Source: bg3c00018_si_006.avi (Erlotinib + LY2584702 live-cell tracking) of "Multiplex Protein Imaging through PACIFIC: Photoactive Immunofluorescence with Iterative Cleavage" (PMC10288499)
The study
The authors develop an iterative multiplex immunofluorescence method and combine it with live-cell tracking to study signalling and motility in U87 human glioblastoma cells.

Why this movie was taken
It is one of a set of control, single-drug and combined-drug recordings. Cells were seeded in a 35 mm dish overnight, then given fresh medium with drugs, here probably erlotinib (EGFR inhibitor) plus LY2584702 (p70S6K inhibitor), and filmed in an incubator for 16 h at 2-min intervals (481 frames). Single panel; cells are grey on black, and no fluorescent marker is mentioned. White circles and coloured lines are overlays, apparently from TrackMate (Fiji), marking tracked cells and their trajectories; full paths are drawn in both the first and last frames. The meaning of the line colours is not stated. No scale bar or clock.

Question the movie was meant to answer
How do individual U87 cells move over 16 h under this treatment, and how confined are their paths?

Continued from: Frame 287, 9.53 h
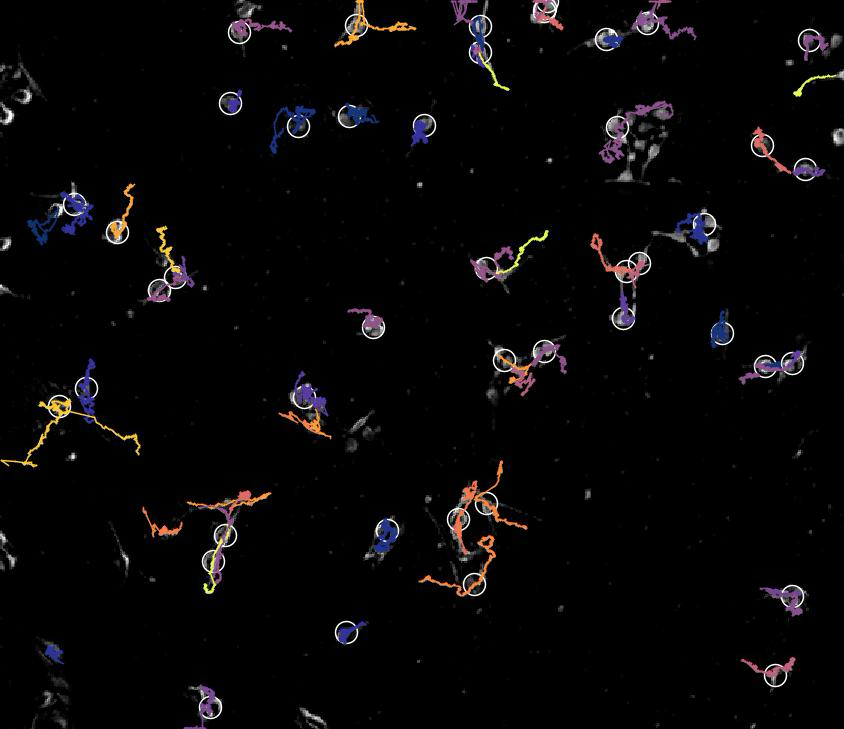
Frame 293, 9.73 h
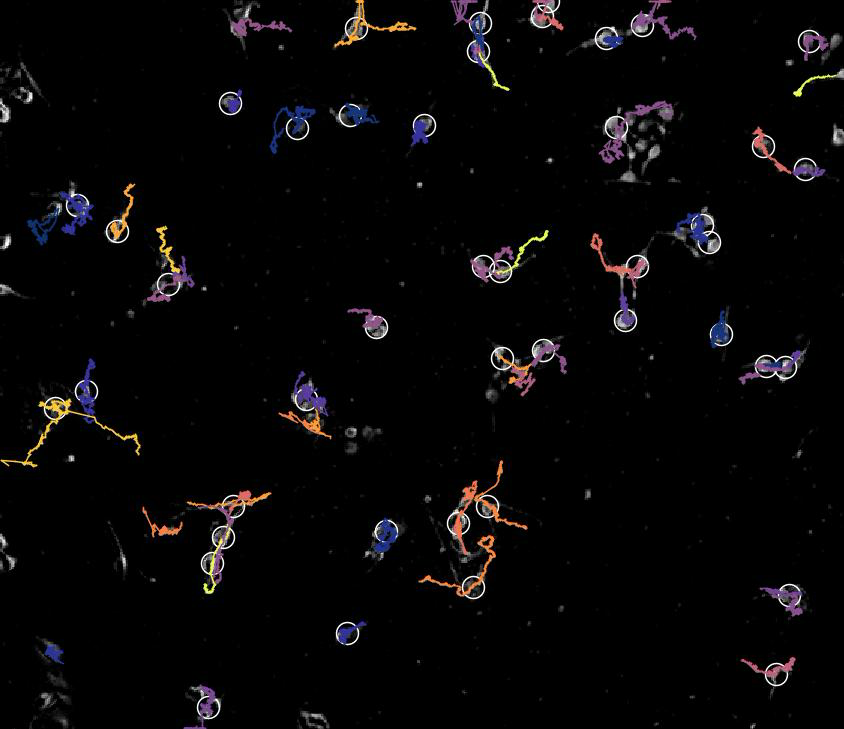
The U87 cells mainly adjust contacts and processes over these twelve minutes, without much travel. The right-side pair draws progressively closer, mostly after 9.6 h, as contact or tension between the cells might cause. The left-middle pair, which had been approaching, merges into one detection from 9.63 h, probably because the bodies now touch rather than because a cell is lost. The opposite happens in two crowded places from 9.60 h: the central tracked body becomes two overlapping detections, each side bearing its own process, and a third body is picked out in the lower-left row. Neither shows rounding or a furrow, so neighbours moving apart is likelier than division.

The clustered cells' long process thins but still reaches toward the upper tethered pair, suggesting remodelling or stretching. That pair drops to one circle from 9.63 h, although both strands to the cell beneath persist and no body leaves, so one detection is lost, not a cell.

Near the centre, the untracked spindle gives way to small rounded bodies by 9.60 h and they stay that way. Rapid process retraction could do this, perhaps through actomyosin contraction, but a lost image at 9.57 h hides the transition. Division is not shown. A second complete image loss at 9.70 h likewise leaves the cells attached and nearly in place.

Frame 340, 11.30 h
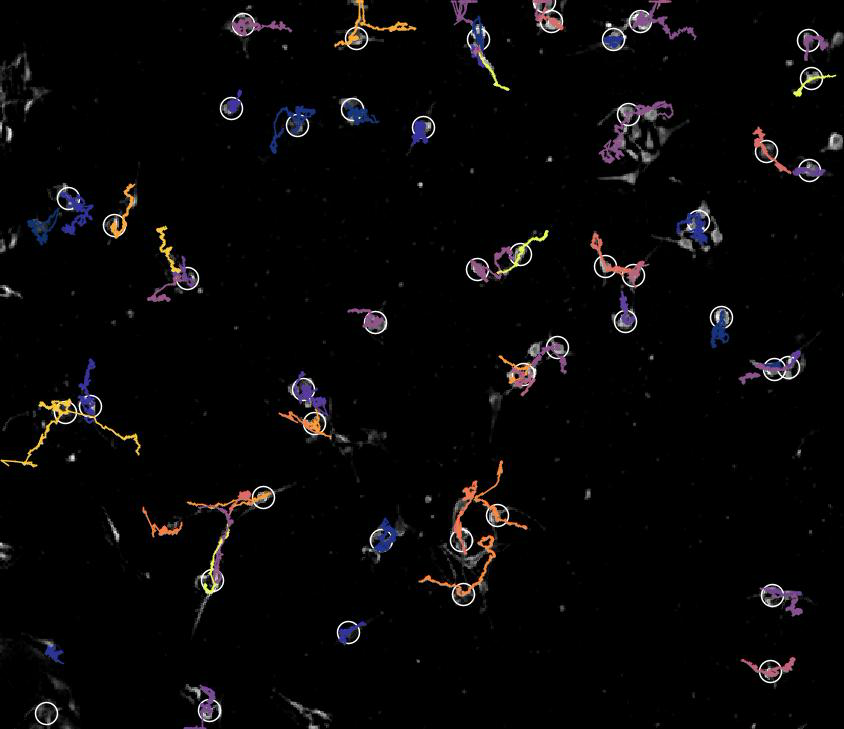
The U87 cells keep exchanging contacts, but some pairs now separate cleanly. The left-middle pair resolves into two bodies again from 10.77 h, confirming that contact hid one cell. In the central tracked pair, the gap more than doubles, mostly by 10.27 h, as one cell moves off behind a long process. Beside the upper tethered cell, its partner loses its strand to the cell beneath by about 10.5 h and then sits about one and a half body widths away. Release of that rear attachment probably frees it to move, while the remaining cell keeps its strand.

Processes also turn over. The cluster's long process is gone by 10.27 h, and another body there extends a new one from 10.53 h, probably through local actin and microtubule growth. In the upper-right group, the broad base pulls in its side arms by 10.3 h, so it was a spread cell margin. The small rounded bodies near the centre regain arms from about 10.5 h, so rounding was reversible; re-spreading after division remains possible. In the lower left, the upper cell advances outward along its process while the two below converge into one detection trailing a long, thin extension.

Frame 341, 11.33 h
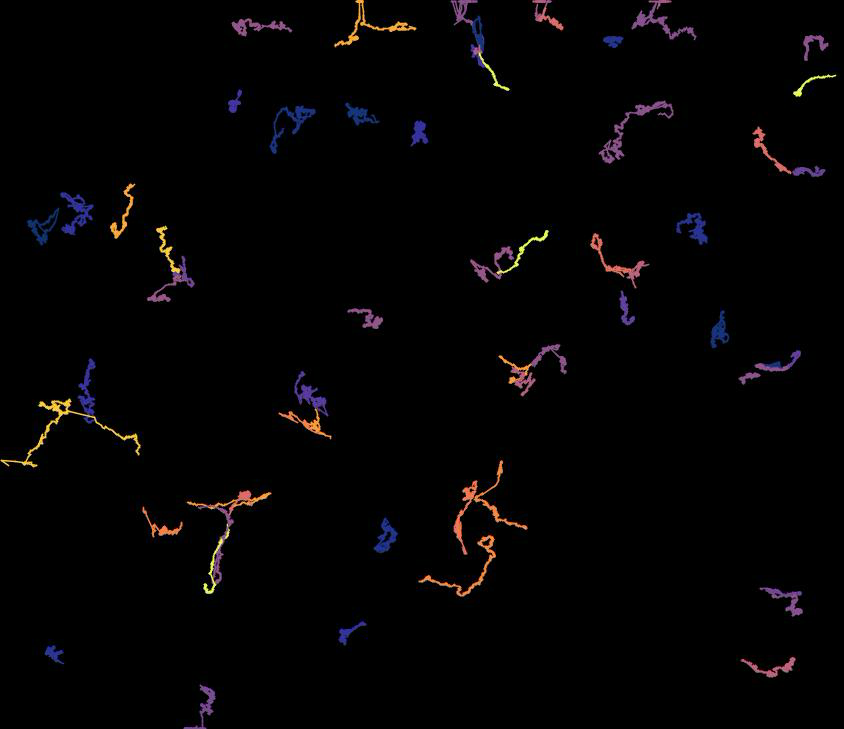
The U87 cells cannot be assessed at this time point: every body and tracking circle disappears together within two minutes, including well-spread cells with long processes. Real detachment would be staggered, with cells rounding and pulling in their processes first, so this is almost certainly another lost image, as at 1.00, 4.87, 9.57 and 9.70 h. It says nothing about death or a drug response.

The remaining paths summarise the whole recording, so they do not report movement in this interval. They do separate cells that keep recrossing a small patch, probably because protrusions compete without lasting polarity, from cells with longer, directed runs. Several paths fork or meet where contacts formed, as in the lower left, where two cells had just converged into one detection. Such junctions can arise from merged or swapped identities, so on their own they should not be counted as divisions.

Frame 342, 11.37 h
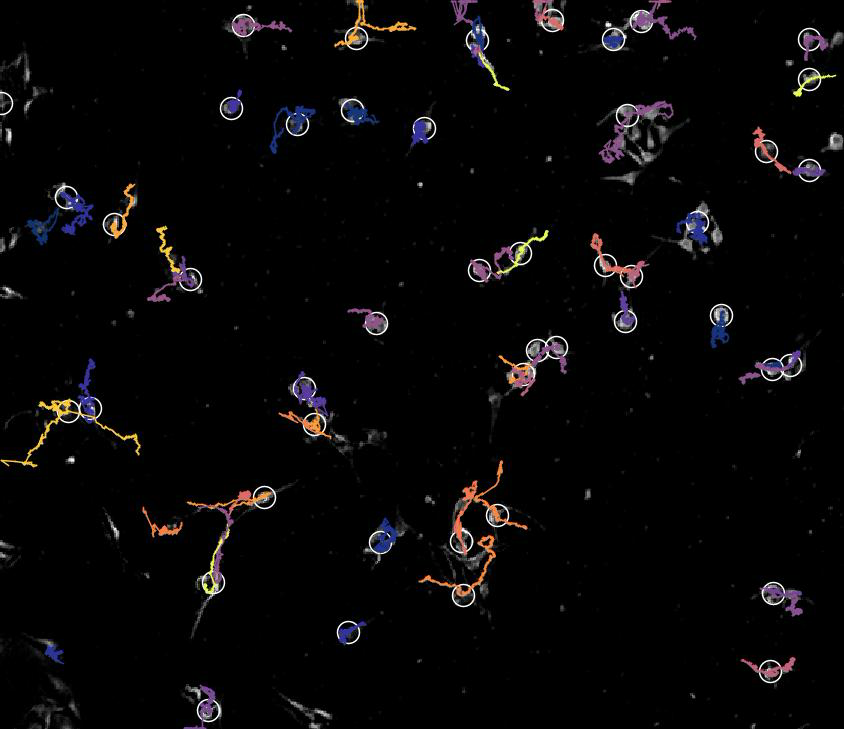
The U87 cells were still attached through the gap: two minutes later they return spread and polarised, so the blackout at 11.33 h was a lost image, as suspected. Rebuilding processes this long would need sustained actin and microtubule growth, so cells that had truly detached could not look like this so soon. The merged lower-left body still trails its long, thin extension, and the upper-right group keeps several bodies linked or overlapped by arms.

Contacts also look intact. The right-side pair remains two adjacent cells, and the partner beside the upper tethered cell is again detected separately. In the cluster above, one cell still holds a process toward the upper tethered cell, with a fainter strand angling nearer to it; whether they touch is not resolved.

With the preceding image blank, no movement can be measured across this step, and nothing here indicates a death, division or drug response.

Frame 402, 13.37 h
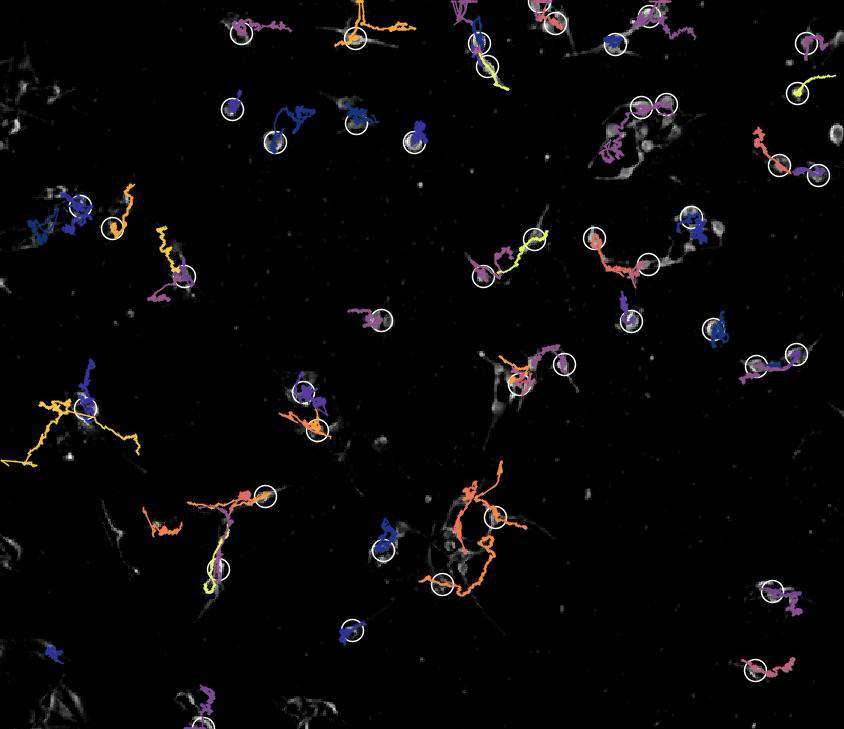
Two U87 cells right of centre are drawing together along an arm. One clustered cell extends a process from 11.70 h, and its body stretches along it by 12.37 h. The upper tethered cell then shifts toward it, mostly after 13.03 h, and by 13.37 h they seem to touch. The arm probably finds and grips its target before actomyosin tension shortens the gap, though active crawling alone would also fit. The tethered cell's partner moves the opposite way, mostly by 12.57 h, with a thin process ahead of it.

A cell near the top centre does something different. It is bipolar, with a long process at each end, until about 13.2 h; within roughly six minutes it pulls both in, shifts by half a body width and becomes a bright, smooth sphere by 13.30 h. So fast a loss of spread adhesions looks like mitotic rounding, in which cortical actomyosin stiffens and the cell lets go of its arms, though simple retraction cannot yet be excluded.

The right-side pair more than doubles its spacing, mostly by 12.37 h, then holds. A cell in the central tracked pair advances behind a lengthening process, as leading-edge traction would predict. In the lower left, two detections become one from 11.70 h among visible bodies, which does not show death.

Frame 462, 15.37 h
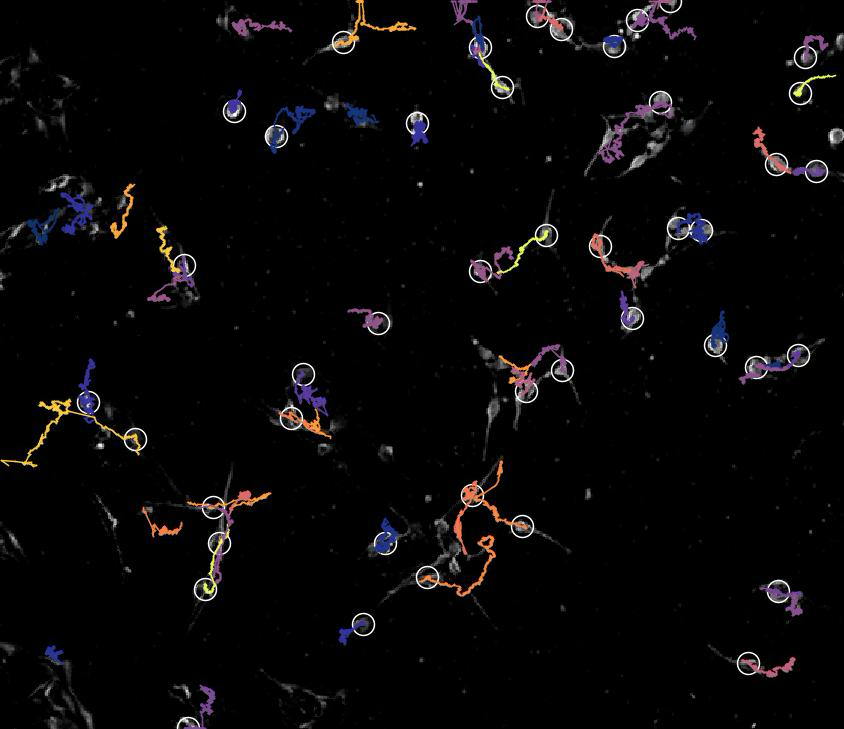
The U87 cell that rounded at 13.30 h near the top centre now most likely divides. It stays a bright sphere until about 13.97 h, then darkens across its middle between 14.03 and 14.20 h, leaving bright caps at opposite ends. By 14.6 h it has lengthened into two lobes that put out thin processes in opposite directions. A furrow about 45 min after abrupt rounding fits cytokinesis; the track line hides part of the cell, so separate nuclei cannot be checked. Cell division therefore remains possible under the probable treatment.

Others separate or run. In the lower left, a second detection emerges beside a tracked cell at 13.60 h and travels over two body widths away, slowing after 14.4 h. Just below, one cell reverses along its earlier route by over two body widths, fastest between 14.03 and 14.43 h; a new protrusion probably took over from the old front. Beneath it, one detection resolves into two from about 13.9 h, as crowded cells coming apart would. In the lower-central group, one cell moves outward behind a long process.

The contact described at 13.37 h persists: the upper tethered cell stretches along the arm and loses its circle almost at once, although its body remains visible. The two bodies beyond it shift toward it, perhaps under tension through that bridge. The upper-right group elongates and extends straight processes.

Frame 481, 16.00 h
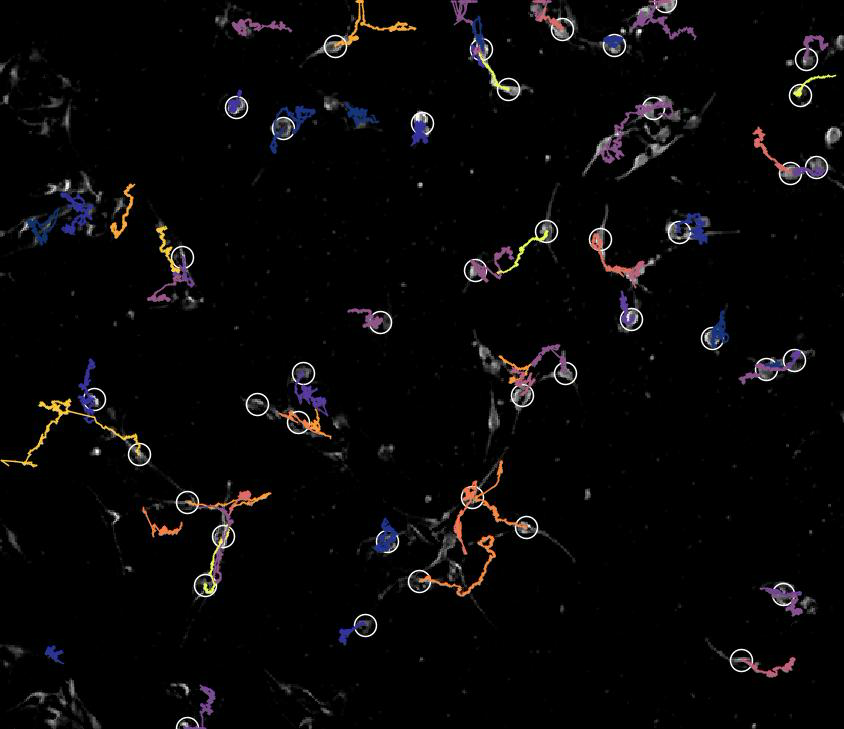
The U87 cells end the recording still polarised and exchanging contacts. In the lower left, the upper cell of the vertical group crawls outward by about a body width, fastest before 15.6 h. The cell that left its neighbour at 13.60 h starts moving toward it as the first one slows. A faint strand spans their shrinking gap, so contacting processes may guide or pull them together, though independent crawling fits too. The right-side pair, which had separated, closes its gap by about a third, steadily between 15.5 and 15.9 h, and the pair above it on that side does the same.

Right of centre, the bridge from the upper tethered cell is now a row of beads, while a body beyond it lengthens a straight process the opposite way. Opposing traction probably stretches the bridge; no clean break is resolved. Near the top centre, the two lobes of the probable division stay side by side, not yet crawling apart. A new detection left of centre at 16.00 h lies on the outer end of a cell that has been stretching, so it could be that cell or a separating neighbour.

Over 16 h, confined shuffling thus coexisted with directed, reversible runs; this recording alone cannot attribute either to the probable treatment.

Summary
U87 cells crawl individually: actin pushes out a process, adhesions grip, and actomyosin pulls the body after it. At 0 h most cells are compact, and within the first half hour two long bridges fail: one parts at about 0.13 h, and at 0.30-0.43 h a tethered pair in the lower left snaps together. Some cells then spread and crawl; the lower-left flattened cell advances, backs up between 6.2 and 7.4 h, and advances again. From about 5 h many cells flatten and extend arms while their bodies travel little, and the area that cells cover grows by roughly 80% between 4 and 16 h. Two cells probably divide, one right of centre at about 4.3 h and one near the top that rounds at 13.30 h and pinches at 14.03-14.20 h. From 9 to 13 h contacts form, loosen and re-form, and late directed runs follow in the lower-left and lower-central groups. By 16 h many cells are spindle-shaped or branched. Motility and probably division therefore continue under the probable EGFR and p70S6K inhibition. Simultaneous disappearances, as at 11.33 h, were lost images. No death was seen, though tracking losses leave some fates uncertain.

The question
Partly answered. The cells are heterogeneous: many recross a patch of roughly one to three body widths for hours, while a minority make longer, sometimes reversible runs. Over 4 h the median displacement is about 0.55 tracking-circle diameters. The same measure gives about 0.7 in the two recordings listed as controls and in the one listed as erlotinib alone, and about 0.4 in the one listed as LY2584702 alone, so movement here is at most modestly reduced. This comparison is weak: each condition is one field, the distributions overlap, treatments are inferred from file order, and equal circle size is assumed because there is no scale bar. Tracking also limits the answer. Cells in contact merge or go undetected, several upper-left cells lack circles at 16.00 h although bodies remain there, and the long lower-left path contains a straight jump and probably joins two cells.

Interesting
1. Tethers store tension. At 0.30-0.43 h a small body is pulled almost four body widths in about eight minutes, and from 11.7 h a process precedes the approach of two cells right of centre before thinning to beads. Other live imaging of U87 cells found thin intercellular tubes that stretch, shorten and last about 90 min on average [PMC10931022]. Confidence is high for the recoil, low for the kind of bridge. Laser cutting, blebbistatin and a membrane dye would test this.

2. Long processes grow while many bodies stay nearly still. Protrusion may be uncoupled from rear release, or the cells may still be spreading after seeding. I am confident of the shape change, not its cause. Live actin and paxillin reporters, with vehicle and single-drug controls, would help separate these.

3. A bipolar cell pulls in both arms within about six minutes, stays spherical for 40 min, then pinches and sends arms out of both lobes. Division under the two inhibitors is the likely reading, with moderate confidence because the track line covers part of the cell. A histone label would settle it and would also separate true forks in the tracks from merged identities.

